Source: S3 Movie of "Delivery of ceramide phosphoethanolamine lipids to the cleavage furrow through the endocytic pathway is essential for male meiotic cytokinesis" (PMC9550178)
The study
The authors work on ceramide phosphoethanolamine (CPE), the Drosophila analog of sphingomyelin, and its role in spermatogenesis. They open testes in culture medium, release cysts of interconnected spermatocytes, and film them live by spinning disk confocal microscopy.

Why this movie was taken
It shows the cpes mutant, which lacks the enzyme that makes CPE; companion movies show a control and a rescue. The caption describes an intact cyst entering meiosis I cytokinesis. Green is Sqh-GFP, the myosin II regulatory light chain expressed under its own promoter, a marker of the actomyosin contractile ring. Red/orange is Feo-mCherry (Ubi-p63E promoter), a microtubule cross-linking protein that marks the central spindle; it is in the nucleus in interphase and moves to the cytosol from prophase to anaphase. Single panel, shown as a 3D volume in a box; other cells lie around the central group. The methods give z stacks of about 80 slices, 0.5 µm apart, every 2 min. The printed clock runs from 0 to about 2 h 4 min. Scale bar 10 µm.

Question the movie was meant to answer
How do the contractile ring and the central spindle behave over time in dividing spermatocytes that lack CPE?

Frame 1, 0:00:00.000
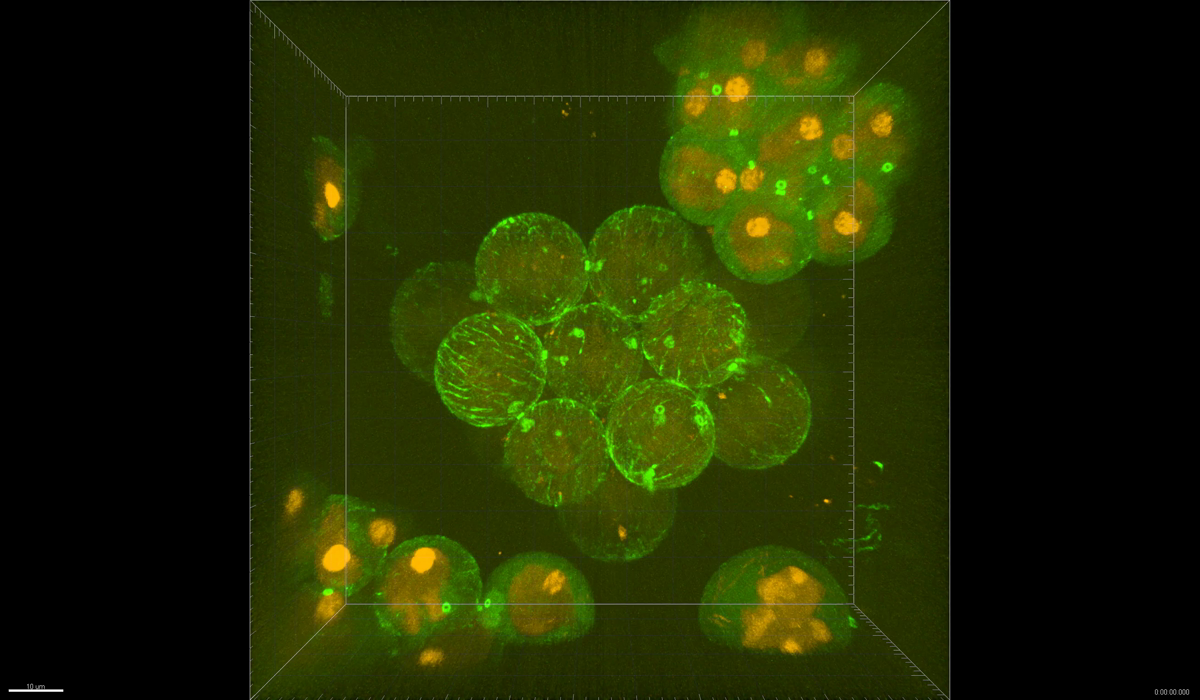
The central group is a cyst of primary spermatocytes, sister cells (normally 16) that stay joined by ring canals left from incomplete mitotic cytokinesis and enter meiosis nearly together. Normally, after chromosomes separate, antiparallel microtubules are bundled into a central spindle, where Feo accumulates. Signals from the spindle activate Rho at the equator, and myosin II gathers there with actin into a ring that constricts the cell, then stabilises as a new ring canal. These mutants cannot make CPE, a membrane sphingolipid, so the movie tests whether ring and spindle still assemble, stay coupled and complete the furrow.

The cyst is already in meiosis but has not begun to cleave. Feo is spread through the cytosol, whereas surrounding interphase cells hold it in their nuclei, with intense bodies that are probably nucleoli. No cyst cell shows a Feo band, so central spindles have not formed. The cells are round, and Sqh lies in cortical filaments, mostly scattered; in one cell they run as near-parallel stripes, perhaps an early step toward a ring, though none has condensed into one. The small Sqh rings and clumps, many at cell contacts, are probably existing ring canals rather than new furrows.

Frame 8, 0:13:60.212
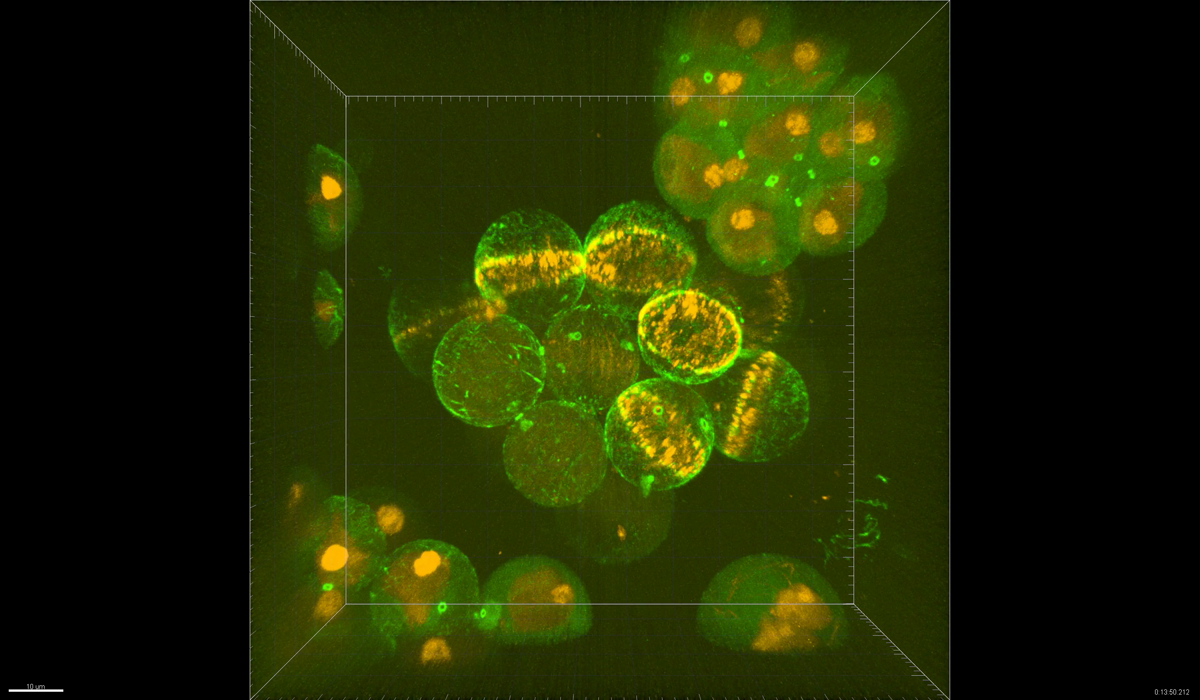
Most of the cyst has entered anaphase and built central spindles, so CPE is not needed to start this step. Feo first appears as faint streaks along the spindle axis, then within a few minutes sharpens into bright bundles aligned across the equator. This probably reflects loss of Cdk1 activity, letting Feo cross-link antiparallel microtubule overlaps. In the cell viewed nearly down its axis, Feo fills the midzone as many bundles and also lines the cortex, where peripheral microtubules could deliver Rho-activating signals.

Sqh gathers at the same equators, overlapping Feo at the rim, so ring and spindle begin in register. The cells are still almost round: assembly has outpaced constriction, with no deep furrow yet.

Sisters are staggered by minutes: the central cell is only starting to show streaks, and two neighbours have none. One of these is the striped cell, whose Sqh stripes have thinned without forming a ring, weakening my earlier idea that they were its precursor.

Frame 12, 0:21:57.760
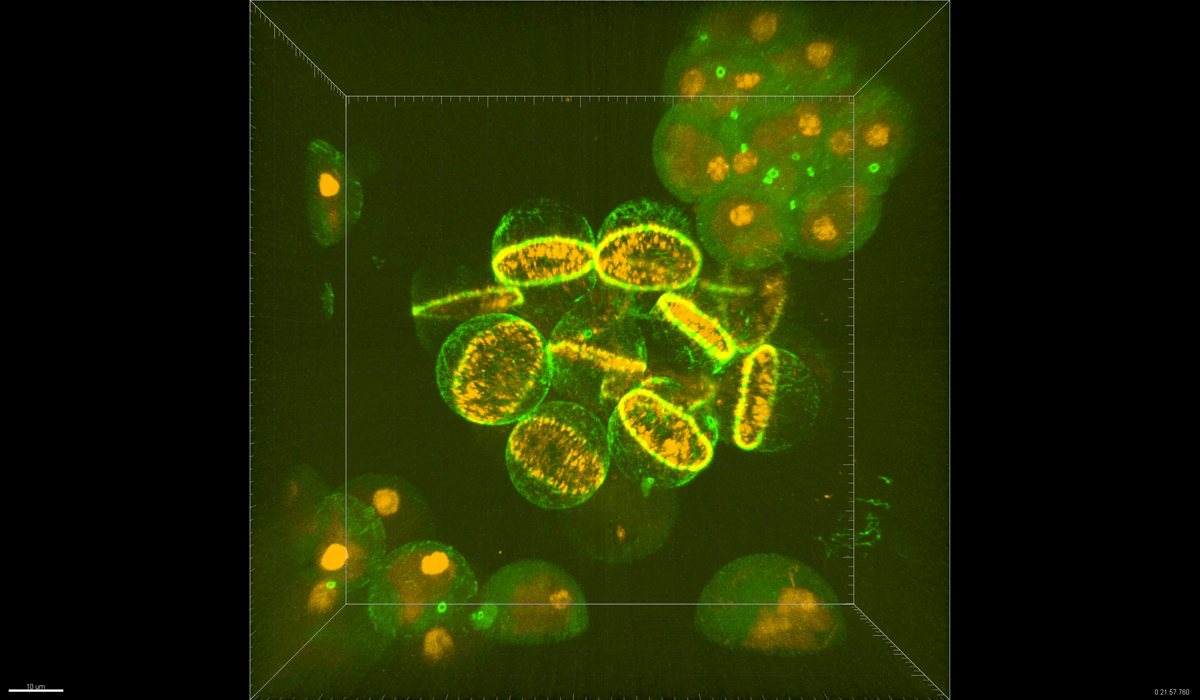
The cyst has moved from assembling rings to compacting them, with little constriction so far. In the leading cells, patchy equatorial Sqh has consolidated into continuous, narrow hoops around the central spindle. Feo still fills the midzone and overlaps Sqh at the rim, so spindle and cortex remain coupled without CPE at this stage. Probably, sustained equatorial Rho activity recruits and activates myosin while filaments slide into alignment. Most hoops still span nearly the whole cell. The cell formerly viewed down its axis now shows its ring almost edge-on because it has turned; most of that apparent narrowing is therefore rotation, not closure.

The two lagging sisters were delayed, not blocked. Both formed faint Feo streaks at about 18 minutes and bright bundles two minutes later; these have now gathered toward the equator, and Sqh is starting to mark the rim in the formerly striped cell. The central cell has likewise compacted its streaks into a narrow band. Feo bundling thus precedes a distinct Sqh hoop in the late starters.

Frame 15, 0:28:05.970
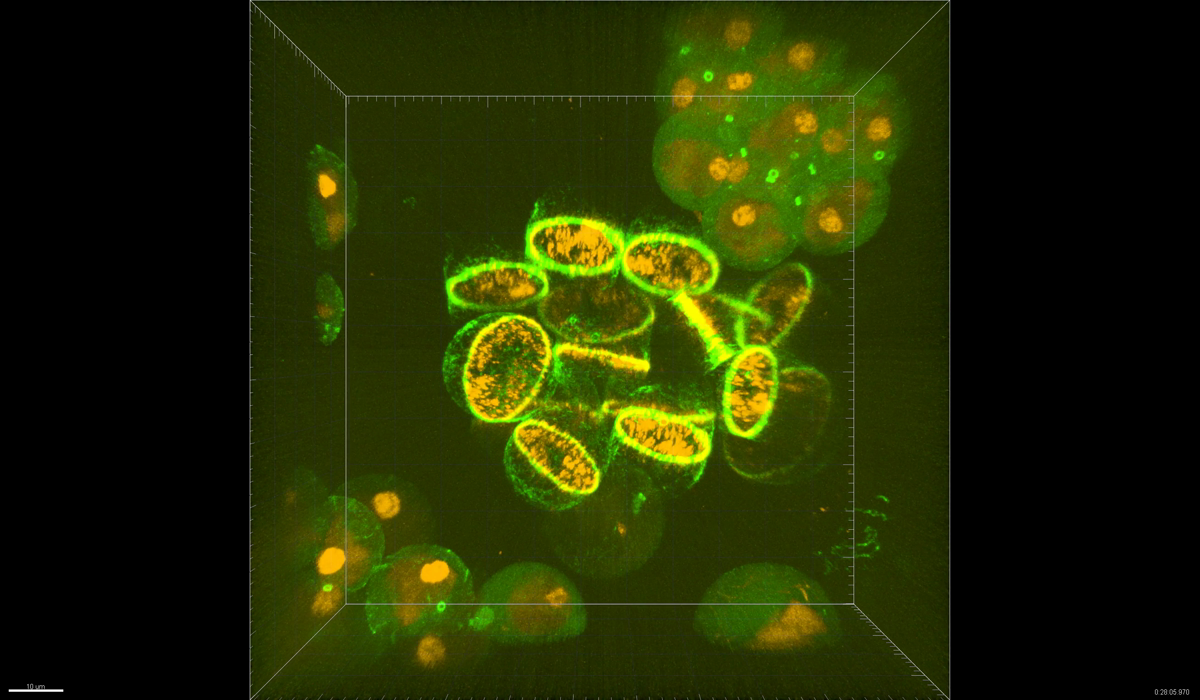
The cyst has largely caught up with itself and begun to constrict, but slowly. Both late sisters now have continuous Sqh hoops around their Feo bundles, about ten minutes after those bundles first appeared, so ring completion does not require CPE in slower cells either. A still later, deeper sister at the lower right is only now gathering a faint, wide Sqh hoop with a little Feo at its rim. Probably myosin continues to be recruited and aligned into the equatorial band.

Leading rings have lost only roughly a tenth of their long diameter in six minutes, and no deep furrow has formed. I judge by long axes because cells are turning; one ring at the cyst edge has opened from nearly edge-on to an ellipse without widening. Slow closure could reflect normal early ingression in these large cells or a furrow resisting constriction; this interval cannot distinguish them.

Feo still meets Sqh at the rim, but bundles in several midzones are patchier, with a sparse centre in one late cell. The companion control and rescue cysts pass through the same sparse-centred stage before the furrow packs their bundles together, so this is probably not a defect. I see no clear detachment from the ring.

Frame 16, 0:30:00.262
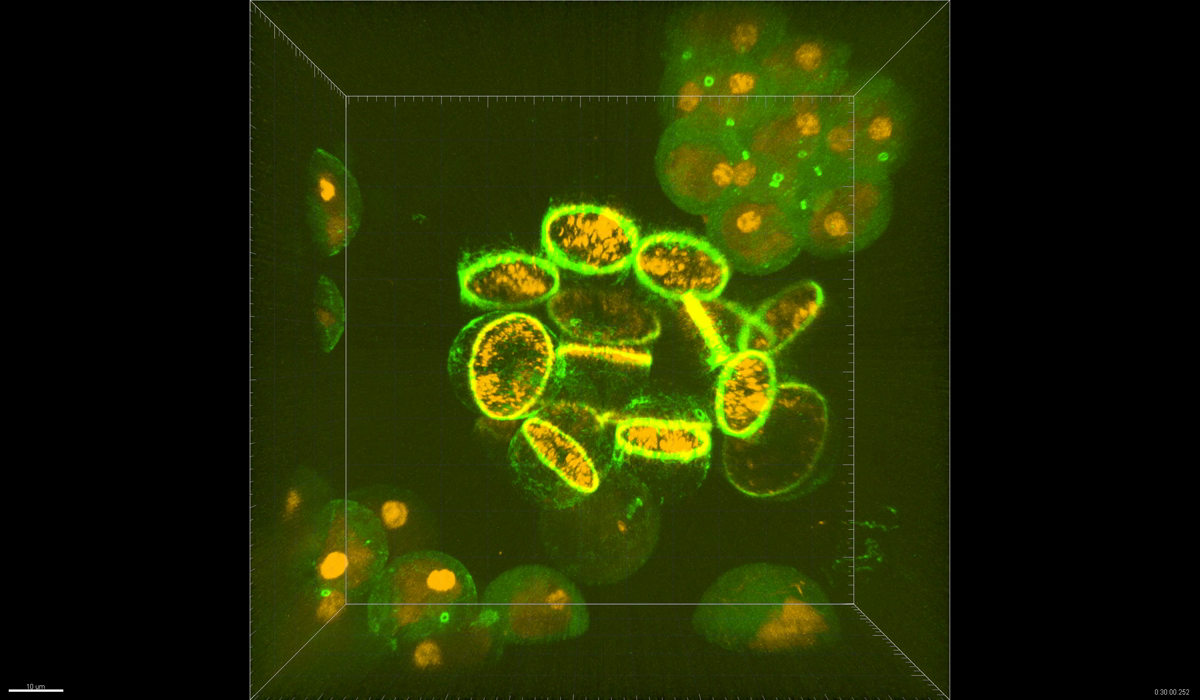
The cyst is still holding assembled rings under slow constriction. Long axes shortened by only a few percent at most in two minutes, and several rings show no measurable loss. The larger apparent shape changes come from cells turning, including the lower ring that flattened and its neighbour that opened. No cell has a deep furrow, so this interval still cannot tell normal early ingression from resistance to constriction.

The central spindles are changing more than ring size. In the top cell, Feo has coarsened into larger clumps with clearer gaps, and in the large late cell on the left it now lies mainly around the periphery, leaving a sparse centre. This supports my earlier guess that microtubules are gathering into fewer, thicker bundles, probably by lateral cross-linking; loss of central bundles is also possible. Feo still meets Sqh at the rim, so without CPE the two remain coupled so far.

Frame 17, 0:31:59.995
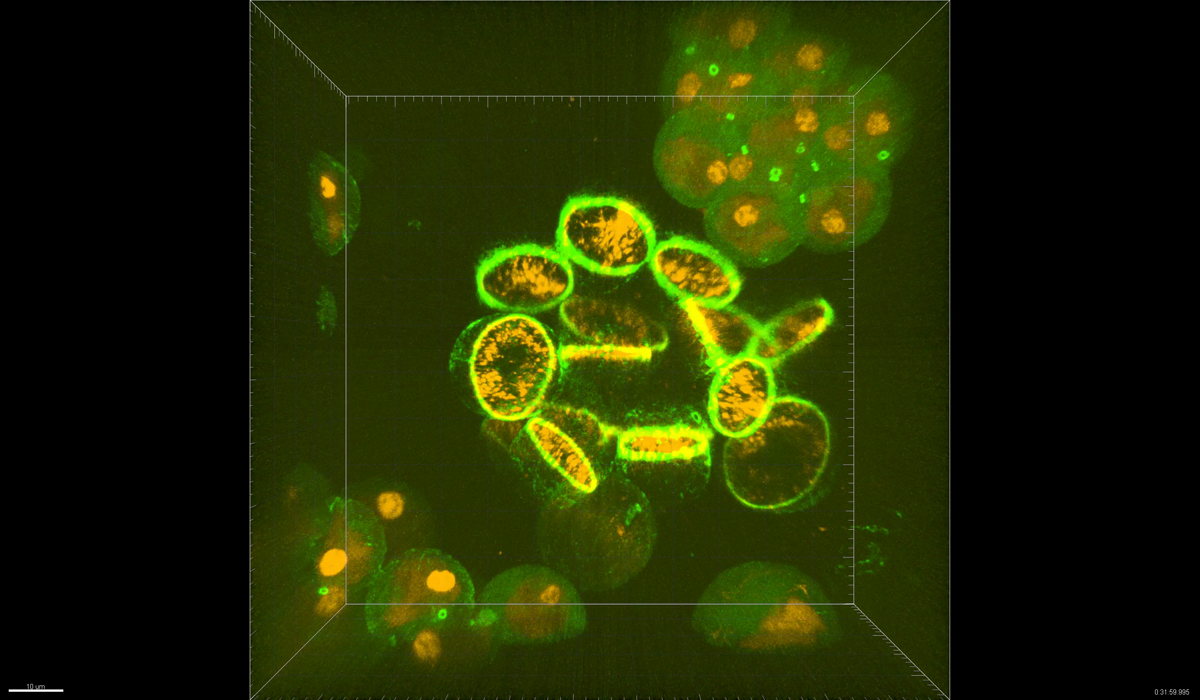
The rings go on constricting slowly while the central spindles inside them reorganise. Most long axes shortened by 2 to 7% over these two minutes, most in the ring beside the interphase cyst and the small ring at the right edge; the top ring looks rounder because its cell turned. In the companion control, rings lose about a tenth of their length every two minutes once closure is under way, so these rings contract but much more slowly. Sqh remains continuous in them, so loss of myosin from the equator does not explain the slow progress.

In the top cell, Feo bundles have massed toward one side, leaving only thin strands and dark gaps toward the opposite rim. Its left neighbour shows a milder version, and both rims now have less Feo overlapping Sqh. This is the first hint that spindle and ring may be separating locally, though tilt could exaggerate it. Bundles may be cross-linking into one mass or losing their cortical anchorage. By contrast, the large late cell on the left has a clearer hollow centre but keeps Feo against its ring, so any uncoupling is not yet general.

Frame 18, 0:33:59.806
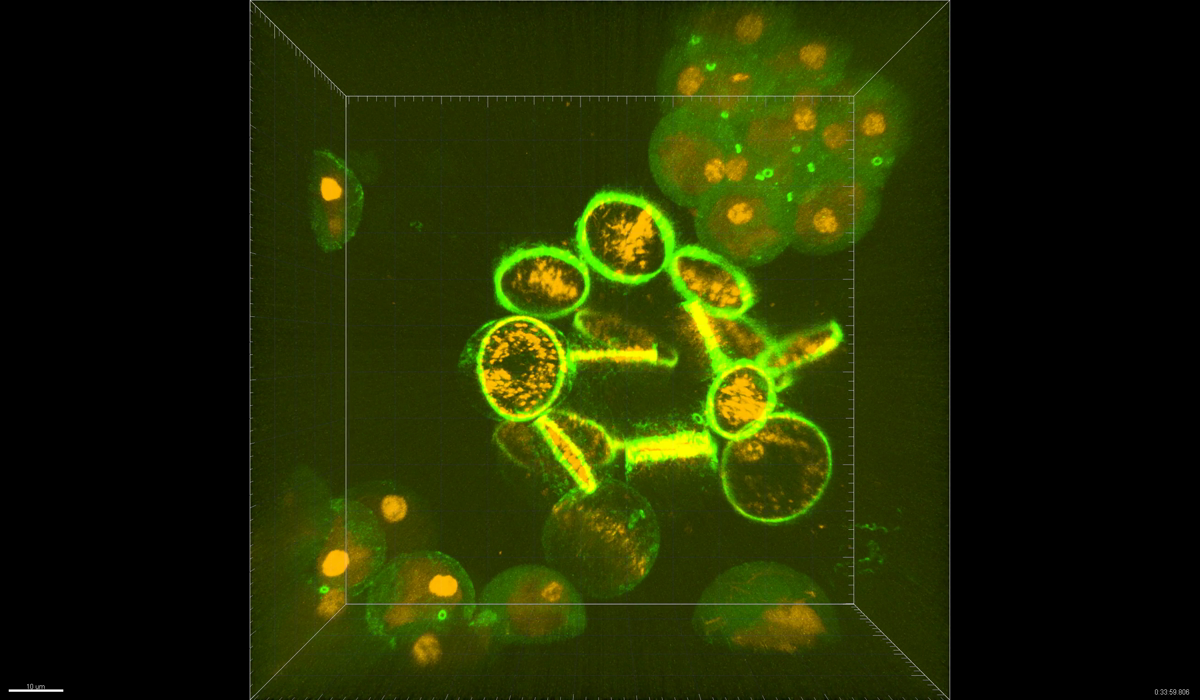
A late cell beside the lower edge of the cyst has just started building its central spindle: Feo, diffuse apart from a small spot two minutes ago, now forms a field of short streaks. Its Sqh is still a faint cortex and an isolated clump with no hoop, so bundling again precedes the ring. If it is a sister, it trails the leaders by about 20 minutes.

The older rings keep shrinking at a crawl. Each lost at most about 4% of its long axis in these two minutes, barely above what I can measure, but several have now lost about a tenth since 28 minutes, so they are contracting against resistance instead of standing still. The large thin ring at the lower right looks rounder mainly because its cell turned.

The case for local uncoupling is stronger. In the top cell's left neighbour, Feo has drawn into a central clump, leaving a wider dark gap inside a continuous Sqh hoop. The top cell still has bundles near one side of its rim but few opposite. Probably microtubules are coalescing after losing cortical contact, though I cannot tell which comes first. The hollow midzone on the left keeps Feo at its rim, so separation still varies between cells.

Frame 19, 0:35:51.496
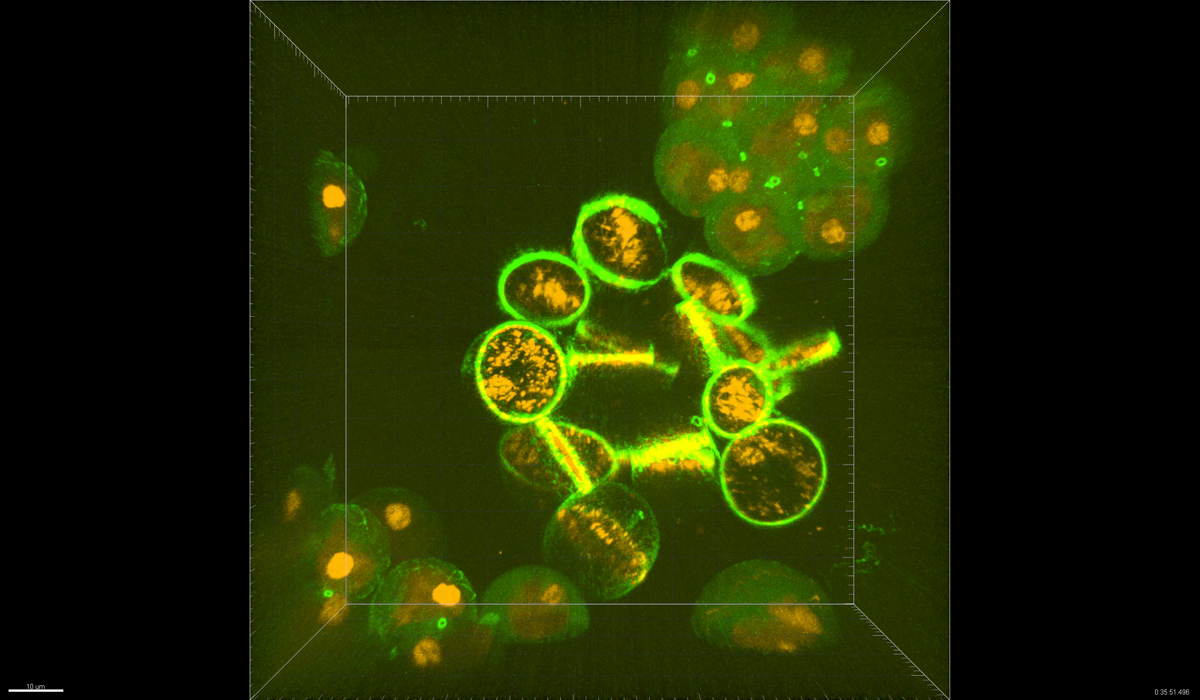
The top cell's contractile ring has abruptly lost its uniformity, the first sign that ring integrity may fail here. Thick Sqh still covers the top, left and lower rim, but ends bluntly at the upper right, leaving only thin strands down the right side. Turning could change its apparent thickness, but a blunt end suggests local thinning or rupture under tension. The continuity I noted at 32 minutes no longer holds in this cell.

Its Feo bundles have also drawn off the upper-right rim into a central column, in the same two minutes as Sqh thinned there. Lost spindle contact alone is a poor explanation: the left rim has been short of Feo since 32 minutes and is still thickly lined with Sqh, whereas the ring failed on the side where bundles had stayed longest. A failing cortex may have released the microtubules, or both may have come away from a weak stretch of membrane. The left neighbour keeps a complete ring around its clump, so detachment does not immediately break a ring.

Elsewhere the rings contract a little faster, losing 2 to 8% of their long axes in two minutes, most in the two right-hand rings. The latest cell has gathered its Feo streaks into a row of equatorial bundles within two minutes, still without a distinct Sqh hoop.

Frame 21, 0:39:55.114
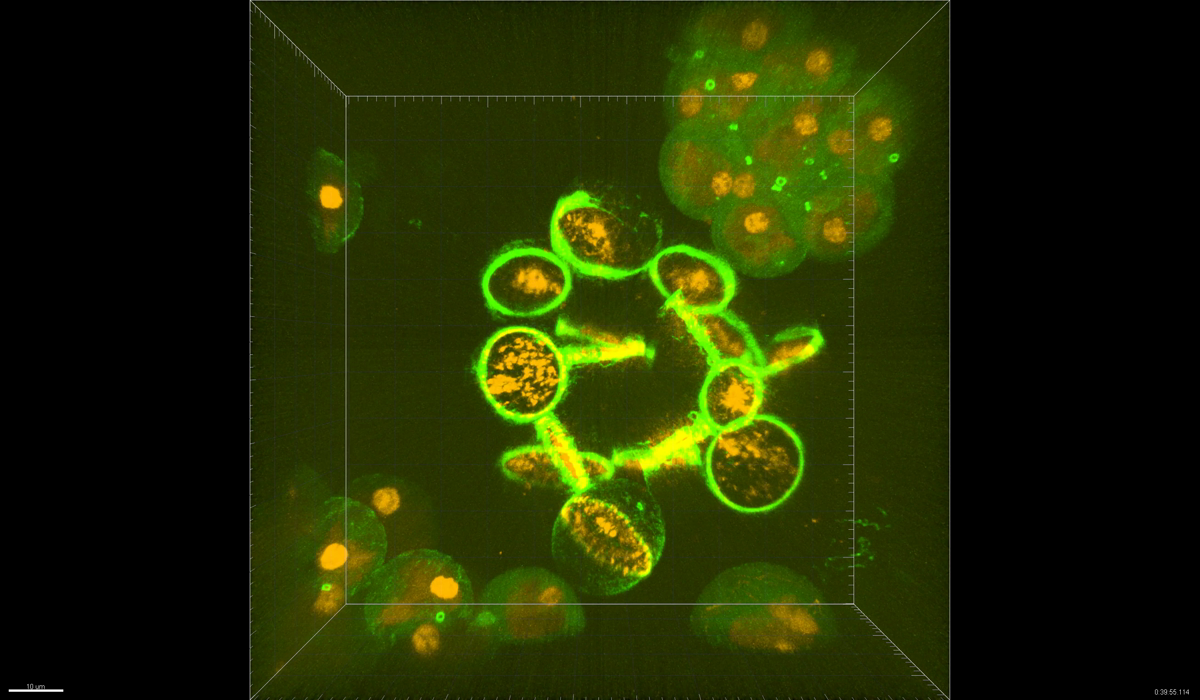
The top cell's contractile ring has come apart, so rupture or local disassembly now explains the blunt end better than turning does. Its upper-right Sqh first tapered away, then broke into scattered specks along that cortex, leaving a thick C whose free upper end juts outward. The thick remnant probably still bears tension, while the open arc can no longer transmit it. Feo has retreated into a mass near the surviving arc, emptying the opposite half.

Spindle detachment is spreading. In the ring next to the interphase cyst and in the small ring on the right, Feo is drawing into a central clump away from a still-continuous Sqh hoop. The edge-on ring between these two is losing its Feo, and its Sqh band is fraying into loose side filaments. Closed rings nevertheless outlast lost contact for minutes.

Constriction continues meanwhile. The large thin ring at the lower right shrank about a tenth in both dimensions, which rotation cannot explain, and the left midzone's ring and the left neighbour's shortened by about 5%. The latest cell's Feo bundles now outline its equatorial rim, with Sqh beginning to overlap them.

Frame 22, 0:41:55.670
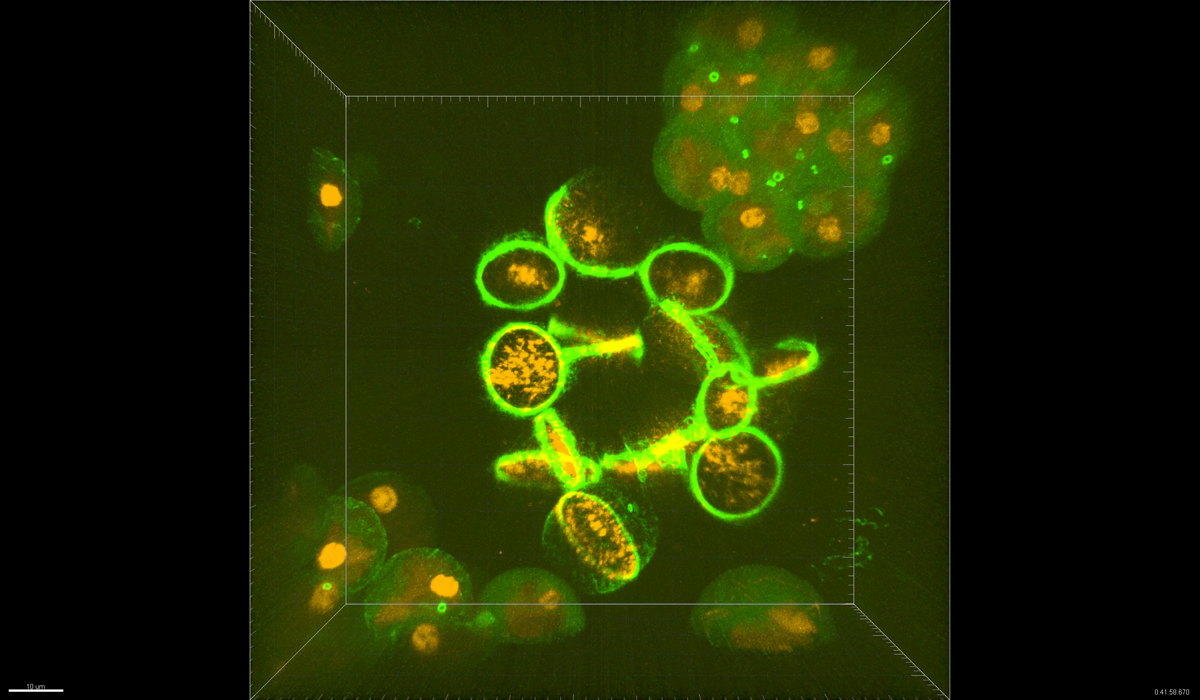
The top cell's broken contractile ring is now recoiling. With nothing joining its ends, the surviving Sqh has thinned and spread from a thick C into a shallow open arc, and the specks along the lost side have mostly gone. That cortex has bulged outward, as expected if stored tension is released and cytoplasmic pressure pushes into the gap, so this cell is probably undoing what little ingression it had. Its Feo mass has dimmed and loosened into fine streaks; without a ring to compact it, the spindle may be coming apart, or simply disassembling with time.

The latest cell has done the opposite: Sqh has closed into a thin hoop around its Feo bundles, about eight minutes after they appeared, so assembly is again normal in order.

The large thin lower-right ring lost another 7% in both dimensions and the left midzone's ring about 5%, while the others have stopped shortening. Beside the interphase cyst, Feo is fading inside an intact Sqh hoop. The left midzone now has bundles across its centre, so its earlier hollow was not a step toward detachment.

